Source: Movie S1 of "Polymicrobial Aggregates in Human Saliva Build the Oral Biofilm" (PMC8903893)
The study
The authors examine the structure and composition of the microbial community in human saliva, and use imaging, cell sorting and sequencing to study how it colonizes surfaces.

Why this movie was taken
It follows surface-bound microbes over time. A saliva-coated hydroxyapatite disk (a tooth enamel substitute) was immersed in pooled human saliva for 60 min, gently washed and placed in a flow cell under filter-sterilized, cell-free saliva. Syto9 (green) stains the microbes and is supplied continuously; it does not distinguish species. Left: confocal images, orthogonal (side) projection above and Z projection (top view) below. Right: matching 3D tracking map made with BiofilmQ; each colour is one initial colonizing unit and the volume traced back to it. Only units bound at 0 min that stayed bound until 360 min are tracked. Yellow and white arrows mark attached single cells chosen by the authors. One frame every 30 min, 0 to 360 min. Scale bar 20 µm.

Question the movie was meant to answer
How do the individual colonizing units, single cells or aggregates, behave over time after binding?

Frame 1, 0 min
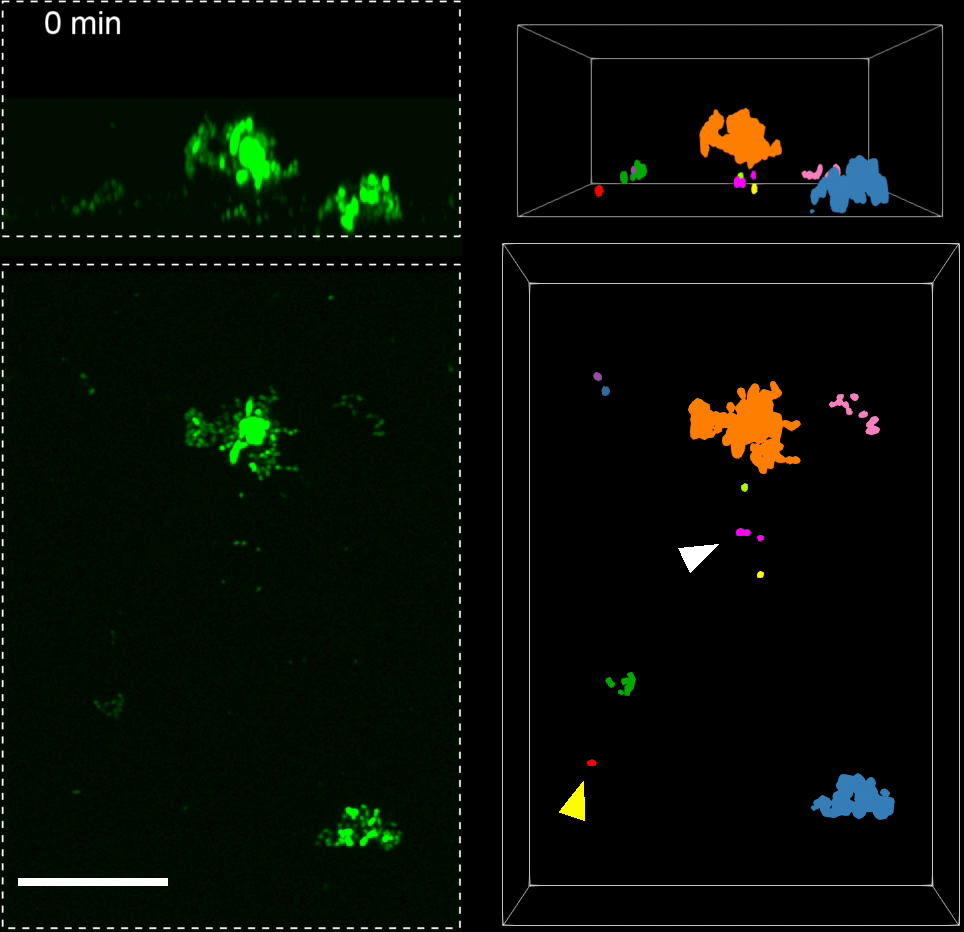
Microbes shed into saliva are settling here on an enamel-like surface, as they do when a cleaned tooth is recolonized. Salivary proteins adsorb to hydroxyapatite as a pellicle, and oral bacteria, notably streptococci in other work, bind it through surface adhesins. Colonizers can arrive as single cells or as ready-made clusters held by cell-to-cell adhesion, matrix or host material. Because the flow cell now supplies only cell-free saliva, no new microbes should arrive, so later gains should come from growth of bound cells or from their movement and local resettling. The experiment asks whether single cells and aggregates contribute equally.

At the start the surface is sparsely and unevenly colonized. Two large aggregates, roughly 10 to 15 µm across, hold most of the Syto9-stained biomass, while small clusters and scattered single cells lie between them. The aggregates are already three-dimensional, so binding, not growth on the disk, probably delivered that structure. The largest hangs a few micrometres above the plane of the single cells with almost nothing stained beneath it, so something unstained, perhaps a shed host cell, may be holding it up. It contains a bright body 4 to 5 µm wide with a short rod at each end, too big for a typical coccus; it may be densely packed bacteria, a yeast or a host nucleus, which Syto9 cannot distinguish. The map includes only units that will persist, so detachment is underrepresented.

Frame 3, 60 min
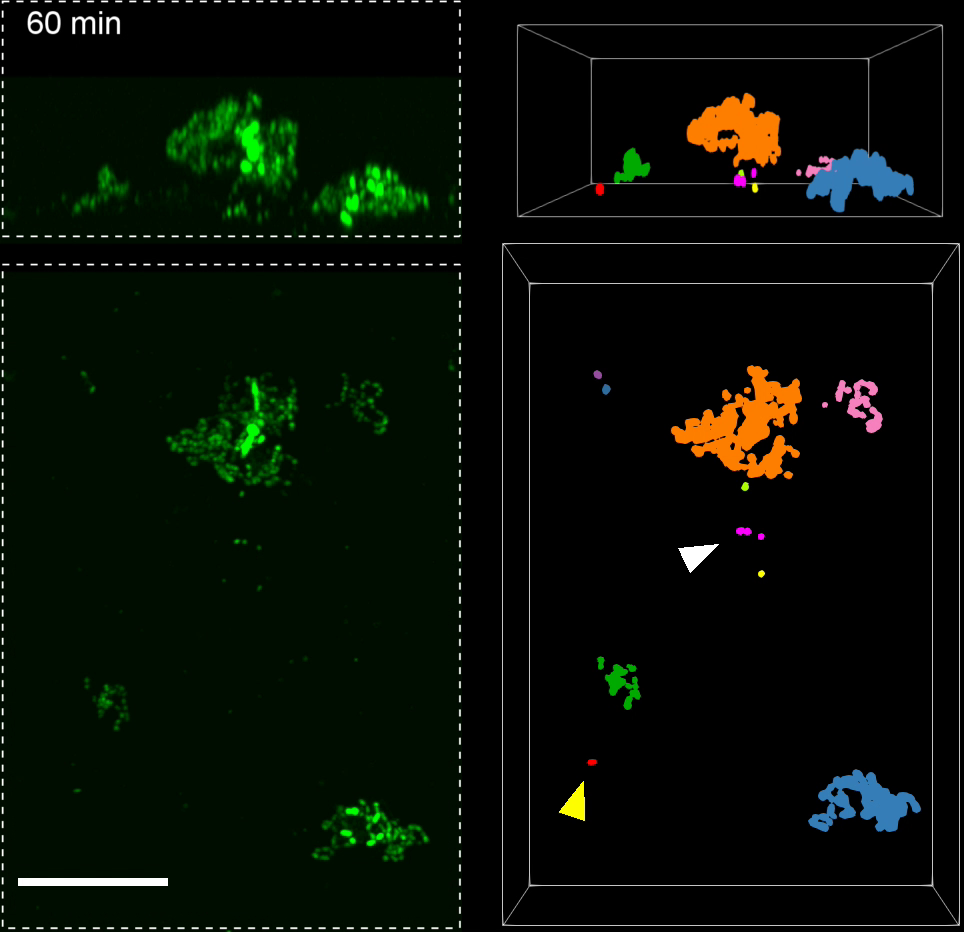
The bound aggregates are already growing, while tracked single cells stay where they landed without obvious multiplication. Within an hour the largest aggregate spreads from about 15 to 18 µm along its long side and its top rises by about 3 µm, and the second widens from about 11.5 to 16 µm. Both fray into beaded strands, one of which loops out from the second aggregate. The two small clusters gain cells too, one extending a curved string of dots and the other piling upward, mostly after 30 min. Strings of coccus-sized cells fit division in one plane with daughters still attached, as in streptococci, though Syto9 cannot identify them. Loosening of packed cells could add to the spread, but brighter staining does not explain it, since the large aggregates dim on average while they widen and the neighbouring single cells brighten slightly without enlarging.

The rounded part of the bright body inside the biggest aggregate shrinks within the hour, leaving mainly the two rods that already projected from its ends. That makes one intact, rigid yeast less likely; a deforming host nucleus or shifting bacteria remain possible.

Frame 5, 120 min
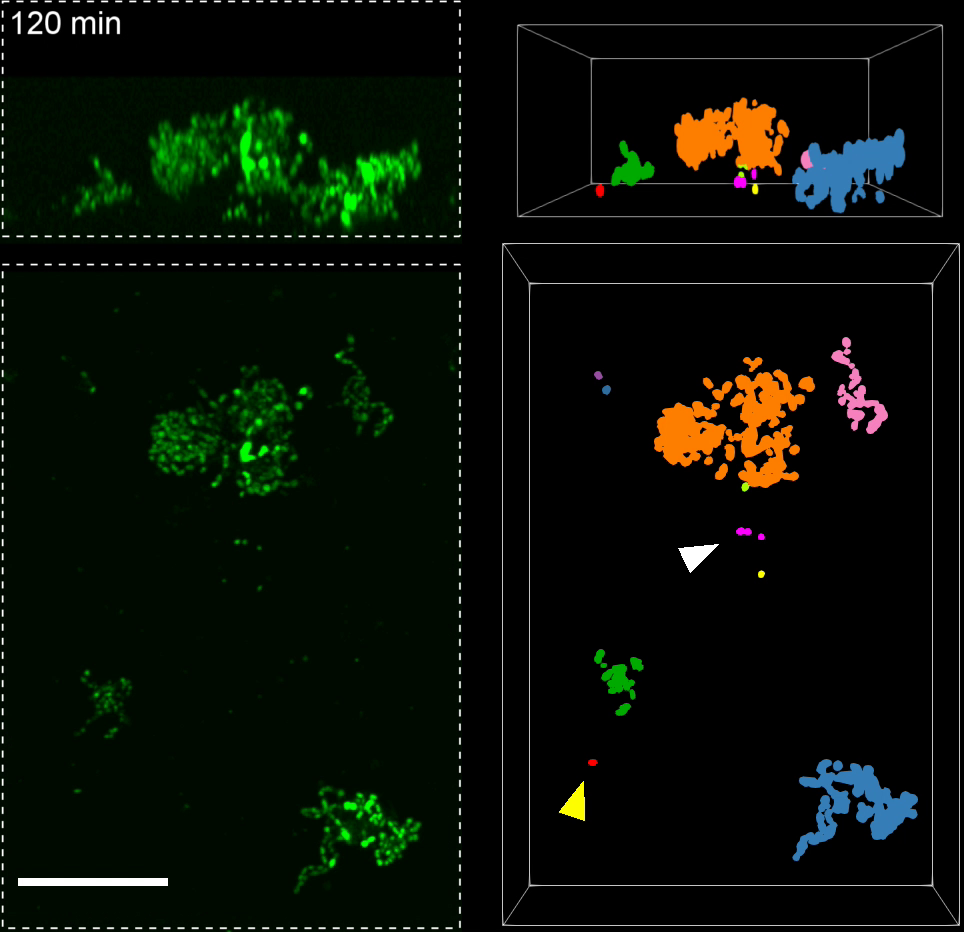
The aggregates keep expanding, now each in its own way, while the tracked single cells still show no multiplication. The largest aggregate widens from about 18 to 22 µm. Its side lobe fills out into a dense ball of cocci 9 to 10 µm across and thickens by about 3 µm down toward the surface, as local division would do, while gaps open between it and the rest, so part of the widening is rearrangement. The second aggregate lengthens its loop into a beaded strand, mostly after 90 min, and its opposite end lifts away from the disk. One small cluster unfolds from about 9 to 13 µm long; the other gains little bulk but sends out two short chains.

Dividing cells that stay linked would lengthen and buckle such chains. Flow may help unfurl them, but strands extending in opposite directions argue against drag alone.

The single cells are bathed in the same saliva but lie flat on the disk, below the raised clusters. In Pseudomonas flow cells, raised cells grew faster than cells on the floor, yet single cells outgrew aggregates where the surface was sparse [PMC4807362], so height alone is a weak explanation for complete stasis on this bare surface. They may instead be dormant, damaged or lacking metabolic partners; Syto9 staining does not establish viability.

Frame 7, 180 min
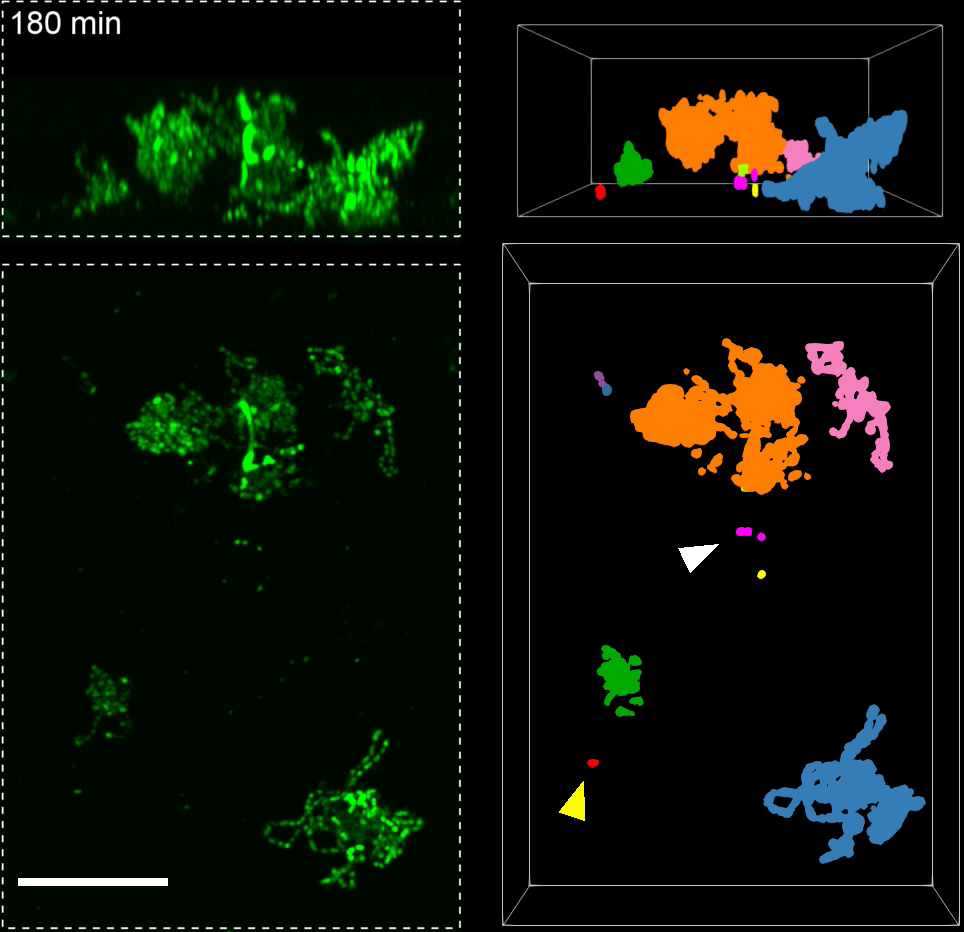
The aggregates are still growing, largely by lengthening chains of linked cocci, while the arrowed single cells have not multiplied after three hours. The second aggregate reaches about 22 µm across. Its earlier outward strand swings up and folds into a short bent chain by 150 min. Beside it a small hairpin of cells enlarges into a wide closed loop, and on another side a new chain extends, reaching about 8 µm as a doubled strand by 180 min. Loops and hairpins fit chains that lengthen while partly anchored and so buckle. The elongated small cluster lengthens from about 14 to 20 µm, ending in a ring and a straight chain, whereas the other mainly fills in its core while keeping two short chains. The largest aggregate's lobe stays compact at about 10 µm as it thickens, so cells there probably adhere more tightly or belong to a different strain.

The bright material inside the largest aggregate now forms a continuous curved thread about 9 µm long, thick at its ends and thin between, already joined by 150 min. Host chromatin stretched between separating parts of the aggregate could produce this, as could a filamentous microbe; packed cocci seem less likely.

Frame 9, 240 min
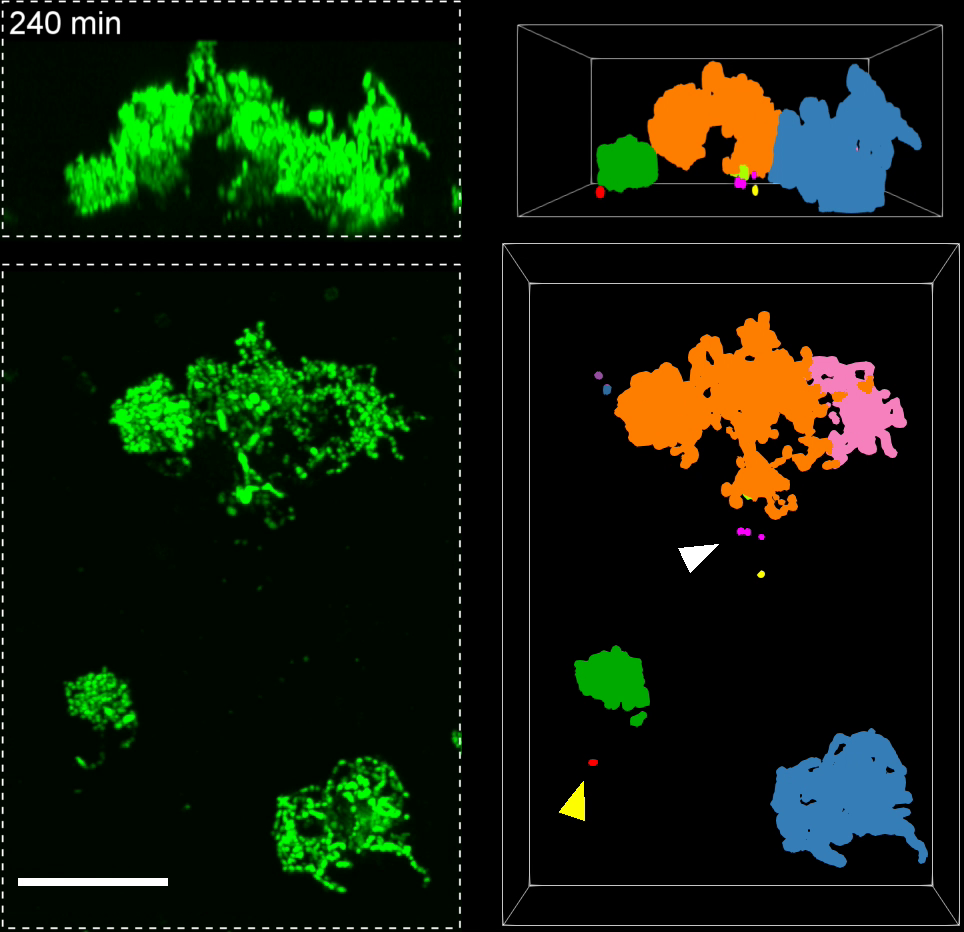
The expanding aggregates now meet: the largest has made contact with the elongated small cluster beside it, forming one community about 43 µm across. The gap between them is still open at 210 min, so they merge in the last half hour. The largest widens from about 24 to 30 µm and arches over a gap near the disk, while its neighbour folds into a broader mesh. Microcolonies can thus join by growing and rearranging locally, though tracking near the contact cannot securely assign ancestry. The second aggregate draws its loop and outward chain into a dense network. The other small cluster's core thickens from about 5 to 8.5 µm while two chains still trail from it, one reaching toward the yellow-arrowed cell.

Aggregate Syto9 signal nearly doubles after 210 min, whereas single cells on the disk dim by about half. A uniform gain change would not do both, so the imaging or the dye supply at different heights probably changed, and the sudden volume gain is exaggerated.

The arrowed single cells remain unmultiplied beside this growth. The bright thread persists through 210 min and then shortens to a branched piece. Near where its upper end lay, a cluster of three or four rounded bodies appears, each about twice as wide as the chain cocci; they may be separate large cocci, small yeast or fragments of host chromatin.

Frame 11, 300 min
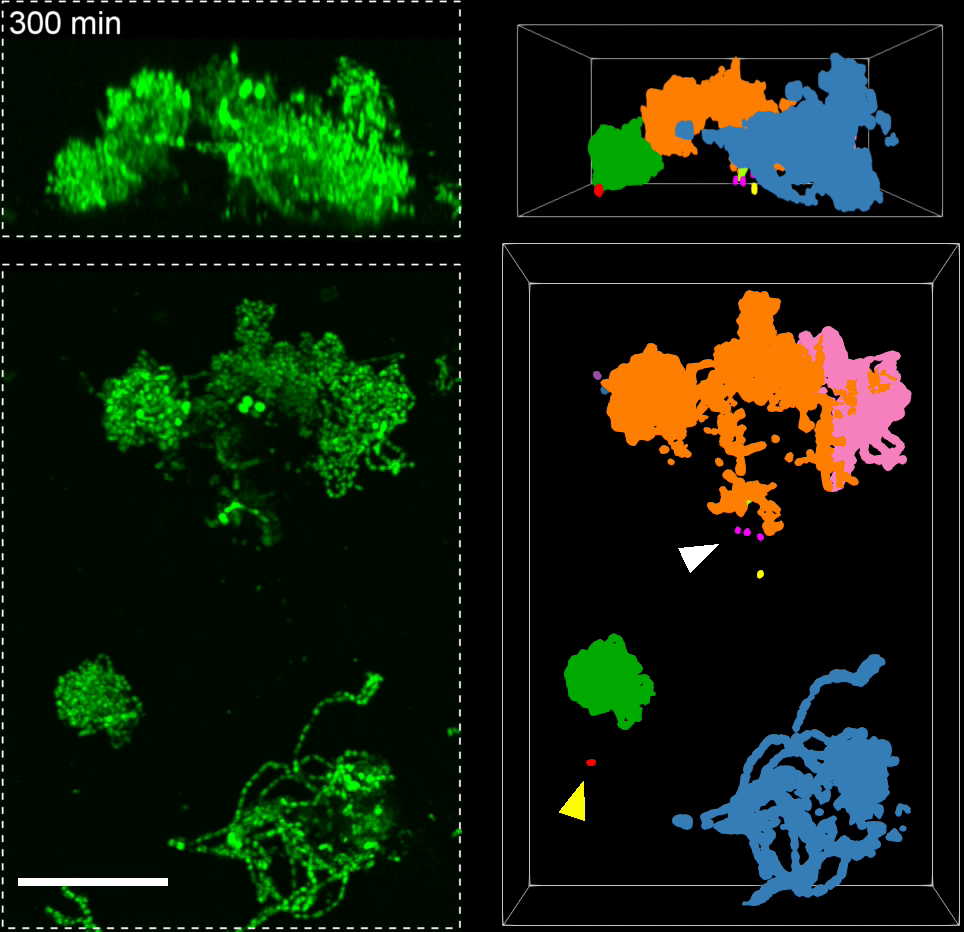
The second aggregate now opens from a dense network into a loose skein of long coccus chains. It spreads from about 22 to 30 µm across, mostly before 270 min on one side. By 300 min a chain that lay folded along its edge reaches roughly 15 µm outward. Division with daughters still linked supplies the length, but such rapid reach probably also needs slack chains to unfold and swing out. The other small cluster thickens as a ball, from about 9 to 12 µm, and its trailing chains shorten into the mass by 270 min. Compact and chain-rich growth thus coexist in the same saliva, although this ball also had chains earlier.

The merged community densifies where the former small cluster joined, and a column of packed cocci extends outward from its edge, while its central strands thin. Aggregate Syto9 brightness falls after 240 min as the aggregates enlarge and several single cells partly recover theirs, so the earlier jump was largely staining or imaging. The three or four rounded bodies keep their size and grouping, so they are not visibly budding or dividing. The bright branched piece below them moves toward the white-arrowed cells.

Untracked chains enter from the field edge. The arrowed cells still have not multiplied, and the white-arrowed pair is now faint.

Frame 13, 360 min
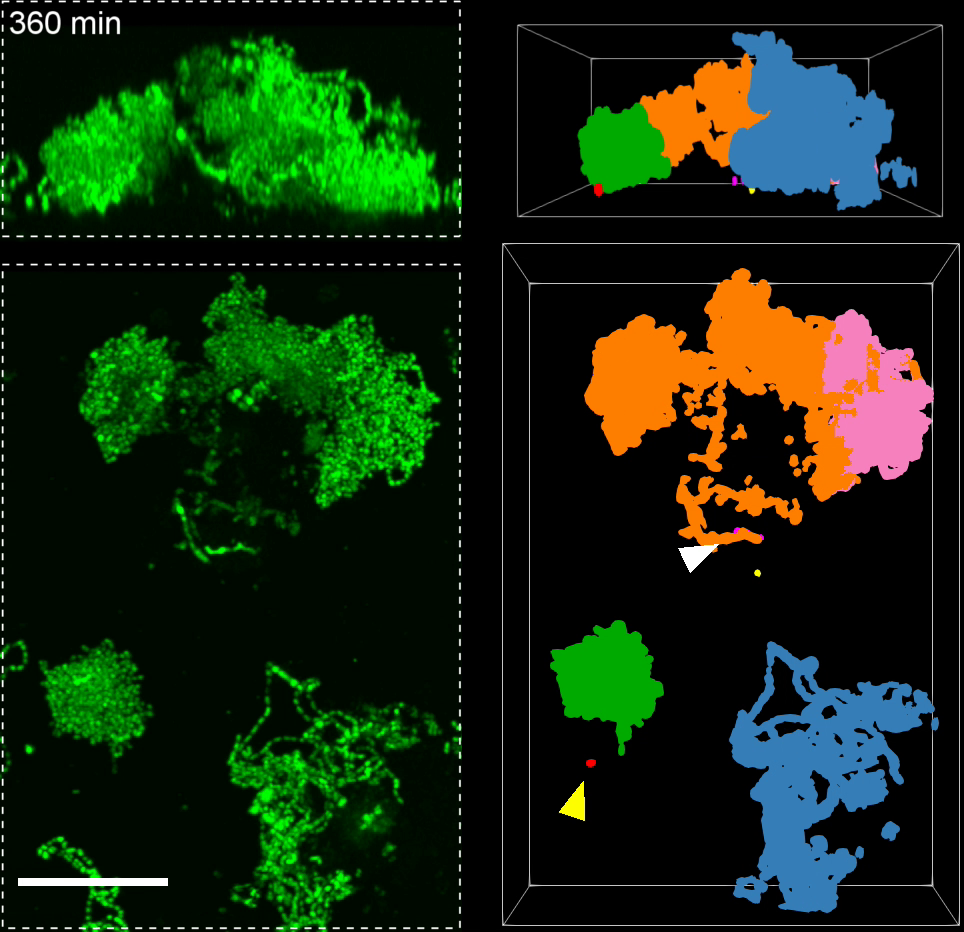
By six hours nearly all the added biomass belongs to units that landed as aggregates or small clusters, while the arrowed single cells still have not multiplied. Single-cell arrival thus looks like a poor start here, though tracking only persistent units in one field limits that conclusion.

The compact cluster grows from about 11.5 to 14 µm, still as a ball. The merged community widens from about 45 to 49 µm, and chains at its outer flank fill into a dense mass. The second aggregate's outward chain has folded back by 330 min, when several parallel ropes of cells span its body; these then gather into a thick column, probably through entanglement and cell-to-cell adhesion as well as division. Most of its chains pull off one part of the original landing site, leaving a bright, hazy patch and a few cells behind, so growth here also relocates biomass.

The bright branched piece lengthens from about 7 µm at 330 min to two jointed segments about 16 µm long in all, by stretching, growing or tipping into view; stretched host DNA and a filamentous microbe both remain possible. It now overlies the white-arrowed cells, apparently from several micrometres above. The expanding lobe covers two other tracked cells, so aggregates may overhang static neighbours without recruiting them into growth.

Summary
Salivary microbes bound to the enamel-like disk build a biofilm mainly by growth of units that arrived as clusters. At 0 min, two three-dimensional aggregates and two small clusters sit among scattered single cells; the largest hangs a few micrometres above the disk, perhaps on an unstained host cell. By 60-120 min the clusters spread and fray into beaded chains, as expected when dividing cocci stay linked. From 120 to 180 min the second aggregate forms loops and an outward chain, probably by lengthening, buckling and unfolding. Between 210 and 240 min the largest aggregate meets the neighbouring small cluster, and the merged community widens to about 49 µm by 360 min. The second aggregate opens into a loose skein by 300 min, then gathers into a column and leaves part of its landing site by 360 min. The other small cluster bears short chains until 240 min, then becomes a ball about 14 µm across. Arrowed single cells stay attached but show no multiplication. Cell-free inflow makes growth the likeliest main source of added biomass, although chain movement, a change in staining or imaging between 210 and 240 min, and untracked chains entering the field also affect its appearance.

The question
Aggregates and small clusters expand, rearrange and can merge, whereas the attached single cells persist without visible multiplication. The movie answers clearly for these tracked units, best by comparing 0, 180, 300 and 360 min. It answers only partly for salivary colonizers in general. It shows one field, tracks only units that remained bound, and cannot identify species or viability. In the companion whole-saliva movie, a speck labelled as bacteria alone becomes a dense ball covering about 16 times its starting area by 220 min, while other specks nearby stay unchanged for most of that time, so stasis outside host-cell aggregates is not universal; that image cannot show whether the speck began as one cell. The yellow-arrowed cell can be followed throughout. The white-arrowed cells fade after 210 min and lie under the bright thread at 360 min. Ancestry near the merger is uncertain. The movie does not show why clusters do better. Crowding by neighbours is unlikely on so bare a surface: in Pseudomonas, sparse single cells outgrew aggregates [PMC4807362]. Cooperation, species composition or cell condition could each explain it.

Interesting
1. Two growth habits coexist in the same saliva: a compact ball and long, looping chains (240-360 min). The ball itself carried chains at 120-240 min, so the habits may differ in degree. They may reflect different species, daughter-cell separation or adhesion. The late difference is clear; its cause is not. Species-specific FISH and regrowth of isolated clusters could test this.

2. Growing aggregates extend over static cells. By 360 min the expanding lobe overlies two tracked cells and the thread overlies the white-arrowed cells. Overgrowth could shelter or starve them; I am fairly sure of the overlap, but the side view suggests the thread passes above the cells without touching. High-resolution z-stacks with viability or metabolic-labelling probes would show whether the cells touch and are alive.

3. The largest aggregate holds a bright body with a rod at each end. Its round part shrinks by 60 min, a thin bridge makes a 9 µm thread by 150-180 min, and after 210 min a shorter branched piece remains, which drifts and lengthens by 360 min. Three or four rounded bodies appear at 240 min near the thread's former upper end and persist; they may be separate objects. Neutrophils are common in the mouth and can release DNA traps there [PMC6449731], so stretched host DNA is plausible, but a filamentous microbe or yeast remains possible. DNase treatment, histone and chitin staining, and FISH would separate these.

